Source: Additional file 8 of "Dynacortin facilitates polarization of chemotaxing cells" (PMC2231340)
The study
The authors deplete dynacortin with a hairpin plasmid, film starved cells exposed to the chemoattractant cAMP from a needle, and compare shape and movement with control cells.

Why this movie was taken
It is the control for the skeleton analysis of protrusions. The cell is wild-type Ax2 carrying the empty vector pLD1, so dynacortin is not depleted. Single panel, differential interference contrast (40x objective), no fluorescent marker. The needle (1 µM cAMP) lies to the left of the field. Computer overlay: white, cell outline; green, skeleton of the cell shape in the current frame; red tips, extending pseudopods; blue tips, retracting pseudopods. Tips come from the difference between the current and next frame, so a new red tip may not touch the green skeleton at first. Frames are 5 s apart; no clock or scale bar is visible in the frames shown. The methods imply about 0.31 µm per pixel, if the file was not resized.

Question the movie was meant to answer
How many protrusions does a control cell extend and retract over time, and in which directions relative to the needle?

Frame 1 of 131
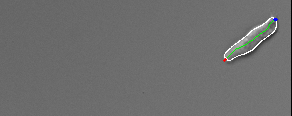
This starved Dictyostelium amoeba is already polarised and advancing obliquely toward the needle side. Its body is several times longer than wide, and its skeleton is one unbranched line, so no side pseudopod stands out. The overlay, which compares this frame with the next, marks extension only at the needle-facing end and retraction only at the opposite end, as expected of a single front and a withdrawing rear.

From other work, starvation makes these cells express cAMP receptors and relay machinery. Receptors spread around the membrane read the gradient through G proteins, and Ras, PI3K and Rac signalling favours Arp2/3-driven actin assembly at the front. Myosin II stiffens the flanks and contracts the rear. Crosslinkers such as dynacortin help set how readily the cortex deforms. None of these molecules is labelled here; contrast comes from optical path differences, so only shape reports on them.

This cell carries the empty vector and keeps its dynacortin, so it sets the baseline for how often, and in which directions, a normal cortex extends and withdraws pseudopods. Its elongated shape suggests polarity was established before filming, probably by development and the gradient together, but one frame cannot separate steering from persistence.

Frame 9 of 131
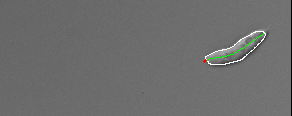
The amoeba turns toward the needle by re-aiming its existing front, without splitting it or starting a new pseudopod. Over 40 s the leading end swings from an oblique course to one pointing almost straight at the needle, so the body bends while the rear still lies along the old axis. The skeleton stays unbranched, and extension tips appear only at the front. Actin assembly is probably being biased to the needle-facing side of that front, although a persistent front that drifted could look the same over so short a time.

The front barely moves for the first 15–20 s, then advances faster. The rear speeds up with it, and body length hardly changes, consistent with rear contraction, probably by myosin II, keeping pace with protrusion. A thin strand trails from the withdrawing tail, probably a retraction fibre still stuck to the substrate. A round vacuole becomes distinct in the rear half, possibly a contractile vacuole filling.

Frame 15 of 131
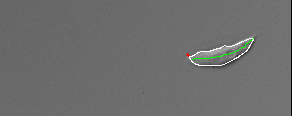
The amoeba keeps travelling on its single re-aimed front, and the body straightens as the rear is drawn round behind it. Over 30 s the front advances about a quarter of a body length, fairly steadily after the first 5 s and with a brief easing at the end. The rear comes in mostly as one pull, 5–15 s into the interval, then slows, so the cell lengthens slightly.

The tail narrows from blunt to pointed, with its strand still trailing. Probably myosin II squeezes the rear while residual adhesion holds the tip, which would loosen the match between front and rear noted earlier.

Extension is scored only at the front and retraction only at the tail. A slight flank bulge at the bend is never scored as a pseudopod. In the last frame the front tapers to one side and its next extension is marked there, perhaps a small steering correction; one step cannot separate that from random wobble.

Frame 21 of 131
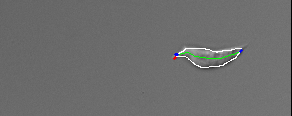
The amoeba's single front swings to one side and back, so it corrects its course without splitting or adding a side pseudopod. The off-axis extension flagged earlier was real: over about 10 s the front hooks toward the side where the tail lies, curving the body into a crescent. No tips are scored at 15 s. By 20 s extension is marked beside the old tip and retraction on it, and a narrow snout then grows roughly needleward, with the next extension even farther toward the other side.

Actin assembly has probably shifted across the front, guided by the gradient or by alternation that needs no gradient. The skeleton never branches, so these front retraction marks may be one tip changing direction rather than a second pseudopod failing.

The rear follows fairly steadily after the first 5 s, and the cell ends about as long as it began. This weakens the idea of a rear moving in separate pulls, although the trailing strand still suggests residual adhesion.

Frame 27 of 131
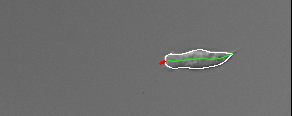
The amoeba turns its narrow snout into a broad, blunt pseudopod aimed at the needle. The snout stalls for about 10 s and, 5 s in, is scored only as retracting, but its tip gives back well under a micrometre before the front behind it fills out to a wedge on both sides of it. Meanwhile the rear keeps coming in and the body shortens, probably because rear contraction moves cytoplasm forward while actin assembly at the old tip falters. The snout therefore looks widened and overtaken from behind rather than withdrawn, so this retraction mark need not mean a failed pseudopod.

Extension is scored again from 10 s and is fastest 15–20 s into the interval, restoring body length. Its marks shift from one side of the front to the middle, so assembly probably wanders locally within one needleward front.

A pointed side bump appears just behind the front, stays in place for about 5 s, and is gone 5 s later. The skeleton kinks toward it but does not branch, and no tip is scored. It may be a failed side pseudopod or a spot of adhesion, so the count could miss such brief protrusions.

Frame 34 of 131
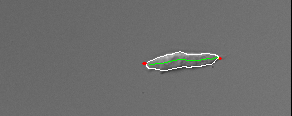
The amoeba keeps its single needleward front, but front and rear now work in alternating phases. Over the first 10 s the front advances quickly and its blunt end narrows to a wedge. It then slows almost to a halt while the rear comes in, so the cell first lengthens, then shortens by 25 s. In the last 10 s the front advances again while the tail stays put, lengthening the cell. This brings back the idea of a rear moving in pulls, probably as myosin II contraction works against adhesion.

A thin spike appears on the flank just behind the front. It stays almost fixed to the substrate as the front passes, and is never scored. It is probably a filopod or an adhesion point.

In the last frame an extension is scored at the tail for the first time. With the trailing strand still there and the front advancing, it is probably slight relaxation or outline error rather than a rear pseudopod, so it could inflate the count.

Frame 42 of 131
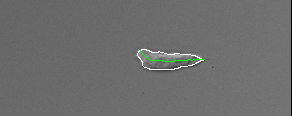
The amoeba swings its front well off the needle axis while its rear keeps coming in, so it bends and shortens. For about 10 s the front advances needleward and tapers. That tip is then scored as retracting while extension begins beside it, and repeated extension on the same side builds a blunt snout at roughly 45° to the body. Needleward progress nearly stops, probably because actin assembly has shifted to that side of the front. This resembles the earlier hook, so such swings may be part of the cell's normal exploration rather than a response to the gradient.

By the end, the shoulder opposite the snout has filled out and a shallow notch separates the two. It could be a competing pseudopod beginning, or cytoplasm pushed forward by rear contraction. The skeleton does not branch into it, and no tip is scored.

Retraction is scored at the tail one step after the tail extension, supporting the view that this was not a rear pseudopod. The tail then hooks toward a speck the cell has just crawled off, lets go by 30 s, and narrows to a point with its strand still trailing. Probably a local adhesion held one corner of the rear until contraction pulled it free.

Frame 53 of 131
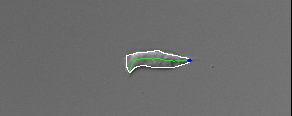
The amoeba swings its front from one flank to the other while its skeleton stays unbranched. Within 10 s a tapered, needleward tip grows from the needle-facing side of the off-axis snout, and the snout's old end is left behind as part of the flank. The opposite shoulder flattens too, so it was probably displaced cytoplasm rather than a competing pseudopod. In other work, Dictyostelium usually starts a new pseudopod at the base of the old one, which is not extended further and merges with the body (PMC2668753); this change of tip would fit that as well as a single bending front.

The new tip is scored as retracting at 10 s, and the front nearly stalls. Extension marks shift from the old snout's side to the middle, where the tip is again scored as retracting at 40 s, then to the opposite corner. In the last 10 s a pointed hook grows there, steeply across the body axis. Actin assembly has probably moved across the front. In other work new pseudopods mostly alternate right and left (PMC2668753), so this swing may need no change in the gradient.

The rear comes in fastest over the last 20 s, with retraction scored at the tail. The cell therefore shortens while its front turns sideways, again suggesting rear contraction can run out of step with needleward protrusion.

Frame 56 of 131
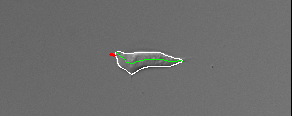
The amoeba splits its front for the first time in these notes, and within 15 s one of the two lobes wins. After 5 s the skeleton forks into the sideways hook and the opposite corner of the front, and both are scored as extending. From then on only the opposite corner is marked; it advances fastest over the last 5 s, and its next extension is aimed nearly straight at the needle. Actin assembly is probably concentrating there as the lobes compete for shared activators or membrane tension, with the gradient perhaps favouring the needleward one.

The hook barely moves on the substrate and becomes a flank bump as the cell passes. A thin strand at its tip suggests a filopod or an adhesion holding it. Its branch lasts two frames and vanishes without a retraction mark, so the count can miss a lobe that is overtaken rather than withdrawn. The last swing was therefore the start of a split front, not a simple shift of one front.

The tail comes in evenly throughout, at about 1 µm per 5 s, while the winning lobe speeds up. Rear retraction therefore does not change visibly as the contest between the lobes is settled.

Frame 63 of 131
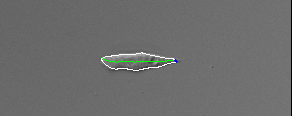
The amoeba consolidates the winning lobe into one blunt front and straightens into a spindle on the needle axis. The front advances for 10 s, then gains little for about 20 s while it re-centres. Extension is scored on its needleward face and retraction on its outer corner; 5 s later the new needleward tip is itself scored as retracting and slips back by about 1 µm, leaving a rounded front and a straight skeleton. Actin assembly has probably shifted back toward the midline, so these retractions look like reshaping within one pseudopod, not the failure of a second.

The losing hook flattens mostly in the first 5–10 s, and its strand is no longer seen. The remaining bulge stays almost fixed to the substrate as the cell passes, again without a retraction mark, probably absorbed by cortical tension.

The tail creeps in for 30 s, then retracts faster in the last 5 s as the front tapers and speeds up. The cell ends about a tenth longer. Here the fastest rear movement coincides with protrusion, so strict alternation of front and rear does not hold.

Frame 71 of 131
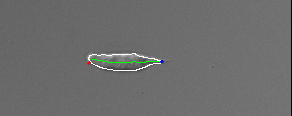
The amoeba keeps one needleward front, which pauses while the rear moves in and then runs forward. The tapered tip that had just sped up barely gains ground for about 25 s, alternating between pointed and rounded, and its corner is once scored as retracting. Over that time the tail comes in, so the cell first shortens by a little under a tenth, and the front becomes blunt. Actin assembly at the tip probably falters while myosin II contraction continues.

Over the last 15 s the front advances about a seventh of a body length, almost restoring the starting length. Extension marks move from one corner, which is scored as retracting 5 s after it grew, across the front to the other side, again suggesting that assembly wanders within one pseudopod. The skeleton never forks.

The tail advances in a few steps of 1–1.5 µm with pauses between them, and each step carries a retraction mark while the pauses carry none. This fits a rear that pulls intermittently against its trailing strand, although so thin a tip could also be outlined unevenly. Front and rear are thus both intermittent but not in time with each other. A small flank bump stays almost fixed as the cell passes, possibly adhesion.

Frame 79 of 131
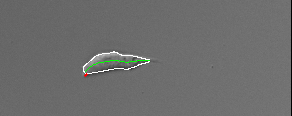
The amoeba swings its single front off the needle axis in two steps toward the same flank while the rear keeps closing in, so it bends and shortens end to end by about a tenth. The corner extension flagged earlier becomes a narrow oblique tip by 15 s. That tip gives way to a needleward one by 25 s, which is scored as retracting at 30 s. Extension then moves back to the earlier corner and the whole front turns about 45°, with the next extension marked farther off-axis.

The skeleton never forks, so actin assembly is probably moving within one pseudopod. Repeating the same side argues against strict left-right alternation here; in other work, consecutive same-side pseudopods are a minority but do occur (PMC2668753). The first oblique tip is lost without a scored retraction, so the count can miss reorientation.

The tail moves in for the first 20 s, with retraction scored at each step from the start to 15 s. It then slips outward by about 1.5 µm, scored as extension, and most of that is taken back one step later, repeating the earlier pair. Probably the rear slackens briefly between contractions while the trailing strand holds it, rather than forming a pseudopod, although outline error remains possible.

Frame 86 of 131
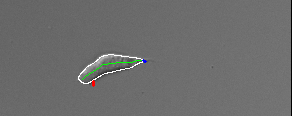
The amoeba overshoots sideways, partly recovers toward the needle, then lets its front falter. The off-axis extension flagged earlier was real: over the first 10 s it draws the front into a narrow snout pointing steeply across the body, with almost no needleward gain. By 20 s the needleward side of that snout has filled out into a blunt front, and extension is scored on that face. Actin assembly has probably moved back across the same pseudopod, as the skeleton never forks.

The front's needleward advance is confined mostly to 10–25 s. It then stalls, rounds up and slips back slightly by 35 s without a retraction mark, so the count misses small front withdrawals. The tail creeps in during the second half, so the cell lengthens, then returns to about its starting length.

The last extension is marked on the inner flank of the bend, just behind the stalled front. It may be a new side pseudopod, but no bulge is yet visible there.

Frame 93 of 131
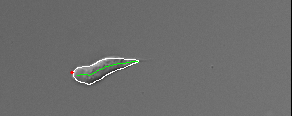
The amoeba extends a side pseudopod from the flank flagged earlier, then abandons it and renews its needleward front. Within 5 s a pointed corner grows out and the skeleton forks for the second time in these notes. The branch is gone 5 s later, but the point persists until 15 s and blunts by 20–25 s. It stays nearly fixed to the substrate with no retraction mark, so the count again misses a lobe that is absorbed rather than withdrawn.

The outlined needleward tip makes almost no progress for 25 s, perhaps because the two sites compete for actin assembly. Faint material lies just outside the outline there from about 20 s, so renewed growth may begin before it is scored. Over the last 10 s the front swells into a rounded lobe, filling out the shoulder opposite the failed pseudopod. Actin assembly probably drives this. The tail's one lasting pull, 25–30 s in, coincides with the swelling, so rear contraction may also push cytoplasm forward. The gradient may have favoured this lobe, but one contest cannot show that.

Before that pull the tail moves in and out by about 1.5 µm on successive frames, scored twice as extension and each time as retraction one step later. This again fits brief slackening or outline error, not rear pseudopods.

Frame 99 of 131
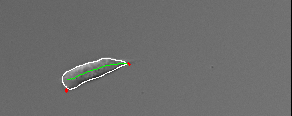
The amoeba first drives its rounded needleward front and its rear forward together, then both halt as the front turns off-axis. For 20 s the front gains nearly a fifth of a body length and broadens into a square end. The tail keeps pace, with retraction scored on three consecutive frames, so length hardly changes. Protrusion and rear contraction, probably by myosin II, are closely coupled here, unlike in the earlier out-of-step phases.

Over the last 10 s needleward progress stops. The corner on the failed side pseudopod's flank swells outward while the opposite corner is scored as retracting. The skeleton never forks, so actin assembly has probably shifted across one front, and the body straightens along an oblique axis. No tip is scored as this corner first bulges, so the count misses the turn's onset.

The failed pseudopod's remaining point flattens within about 15 s. The last frame marks further extension at the new corner, and again at the stalled tail, fitting slackening or outline error.

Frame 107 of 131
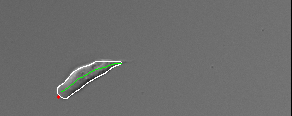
The amoeba commits to the off-axis turn, then partly re-aims the same front toward the needle. For about 15 s the new corner grows into a snout steeply across the body, while the old needleward face gives way and flattens into the flank without a retraction mark. Actin assembly has probably left that face. Extension is then scored on the snout's needleward side, and 5 s later a corner there holds the skeleton's end while the opposite corner is marked. By 35 s both have merged into one rounded front, still oblique, so assembly probably spread across a single pseudopod; the skeleton never forks. The snout's sharpest point may be exaggerated, since faint cell material lies just outside the outline.

The tail's paired extension and retraction marks recur. Its main pull comes 15–25 s in, as the front re-aims, then slows. The cell ends about a tenth longer and tilted farther from the needle axis, so the gradient has not yet brought it back on course.

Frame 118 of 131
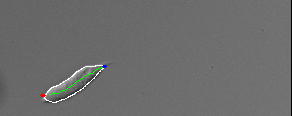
The amoeba begins to correct its off-axis course, swinging the same front back toward the needle. The front tapers as it advances obliquely for 10 s, then nearly stalls until 30 s. During that stall the tail makes its largest pull, shortening the cell by about a tenth. Rear contraction, probably by myosin II, again runs out of step with protrusion and may push cytoplasm into the front before it restarts.

Extension resumes obliquely, where a thin protrusion lay just outside the outline 5 s before it was scored, so the count can lag real growth. By 45 s the needleward face swells into a shoulder, and 10 s later the front is broad, with its next extension aimed nearly straight at the needle. The skeleton kinks but never forks, so actin assembly has probably shifted across one pseudopod.

A blurred shadow appears at the needle-side edge from about 20 s. If it is the needle moving closer, the gradient may have changed, so this turn may not be a response to a constant stimulus.

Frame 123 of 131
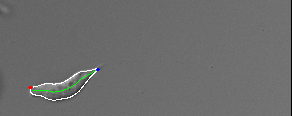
The amoeba completes the turn flagged earlier: its single front now points almost straight at the needle while the rear still lies on the oblique axis, so the body bends. For 10 s front and rear advance together, length holds, and growth sits at the needleward corner of an angular front. The front then rounds and nearly stalls for 10 s, with no tip scored at 15 s, although its needleward shoulder swells over the next 5 s.

In the last 5 s a narrow snout shoots out by about a tenth of the cell's length while the tail stays still, so new actin assembly probably drives it more than a fresh rear contraction. Faint material already lay outside the outline 5 s before. The skeleton bends but never forks.

The tail's marks match its movement here, stopping when it halts. The edge shadow deepens and spreads inward by about 1 µm over 15 s, then starts to recede, so its source may be moving and the gradient may not be constant. From 10 s an unidentified body enters from a needle-side corner; if it is another amoeba, relayed cAMP could also alter the signal.

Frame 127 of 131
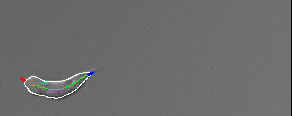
The amoeba broadens its narrow snout into a blunt front, then builds its next extension on the flank where the tail lies, bending itself into a crescent. The snout widens within 5 s and needleward progress pauses until 10 s. A corner then swells on that flank and the skeleton kinks into it without forking. Extension is scored next on the middle of the face, which comes to a point between the corners as needleward advance resumes. Actin assembly has probably moved across one pseudopod again.

The tail comes in over the first 10 s, through the front's pause, with retraction scored at each step. It then all but halts, and no retraction is marked until the last frame. Front and rear each gain about a tenth of a body length, so length holds although the two move at different times.

The unidentified body slides along the field's edge and is gone by 10 s. It shifts nearly 3 µm in 5 s, much faster than this cell's body crawls but close to its fastest snout growth, so drifting material and another amoeba's lobe both remain possible. The edge shadow fades over about 15 s. Whatever cast it, the signal reaching this cell may have changed during the turn.

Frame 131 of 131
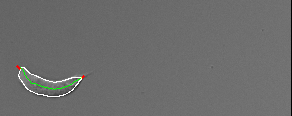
The amoeba ends the movie swinging its single front off the needle axis again, tightening the crescent begun in the last interval. The point at mid-face runs needleward for 5 s, leaving a shallow notch beside the old corner. Extension is scored in that notch, which fills by 10 s, so the face merges without the skeleton forking. Needleward gain then nearly stops as growth climbs toward the flank where the tail lies, fastest in the last 5 s, when a narrow snout forms steeply across the body. Actin assembly has probably moved across one pseudopod; the turn away from the needle fits exploration more than steering.

The tail pulls in, pauses, then resumes; its retraction marks match, and the cell shortens end to end by about a tenth. The final extension marks, on the snout's needleward side and at the tail, cannot be checked without the next frame.

Across these notes the skeleton forks only twice, so this control cell steers mainly from one front. An unbranched skeleton cannot tell a front that is re-aimed from a new pseudopod that starts beside the old tip and absorbs it, the commonest kind of split in other work (PMC2668753).

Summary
This starved Dictyostelium amoeba crawls toward the cAMP needle on one dominant front, gaining about three body lengths in 650 s (roughly 65 µm, or 6 µm per minute, if the file was not resized). From other work, cAMP receptors bias Ras, PI3K and Rac signalling, so Arp2/3-driven actin pushes the front while myosin II contracts the rear; here only shape reports on these.

The cell is already polarised at 0 s and bends its front needleward by 40 s. It then repeatedly swings that front off-axis and usually recovers: a narrow snout stalls and is widened into a blunt front around 100–130 s, and later swings come near 205, 260 and 390 s. The front forks at 265 s and one lobe wins by 275 s. A side pseudopod forks the skeleton at 430 s, loses its branch by 435 s and is then absorbed. A longer off-axis turn from about 480 s is corrected by 610 s, but the cell ends curled off-axis at 650 s. The rear keeps following, sometimes in step with the front and sometimes not, while a strand trails from the tail.

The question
The movie answers it partly. Front extension is marked in 84 of 131 frames (85 tips). Seen from the cell's centre, 71 of these tips lie within 30° of the needle direction and 84 within 45°, on both sides of it, although the front's own tip can point more steeply. Retraction tips number 76: 64 at the tail and 12 at the front. The skeleton forks in only three frames (54–55 and 87). In the matching movie of a dynacortin-depleted cell it forks in 35 of 81 frames, but that compares one cell with one cell.

These are marks per 5 s step, not pseudopods. Tail retraction marks follow tail movement well, but absorbed lobes lack retraction marks (frames 56–63, 87–93), some turns and small front withdrawals are missed, and the seven tail extensions probably are not pseudopods. One cell cannot give the control average.

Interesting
1. Losing lobes stay nearly fixed to the substrate and are absorbed as the cell passes (265–310 s, 430–490 s). In other work most splits end this way: the body flows into the new pseudopod and the old one merges with it (PMC2668753). Confidence is fairly high in the behaviour, low in whether adhesion holds the lobes. Test: image LimE-GFP with interference reflection, and compare talin-null cells.

2. The front swings off-axis repeatedly despite the needle, and once twice toward the same flank (about 350–390 s). In other work a shallow gradient only slightly biases pseudopods that mostly alternate left and right (PMC2729408), so this may be intrinsic. Confidence is moderate. The edge shadow (about 550–620 s) could be a moving needle or another cell, but most swings came before it. Test: image a Ras-GTP or PIP3 reporter in uniform cAMP and in a measured, fixed gradient.

3. Six times the tail is scored as extending by about 1–1.5 µm and then as retracting one step later, beside a trailing strand; a seventh extension is in the last frame. The rear may slacken between contractions against adhesion; at 180–195 s it also hooked toward a speck on the substrate before letting go. Confidence is low to moderate because outline error at so thin a tip could mimic slackening. Test: film GFP-myosin II with traction forces at faster intervals, and repeat in myosin II-null cells.

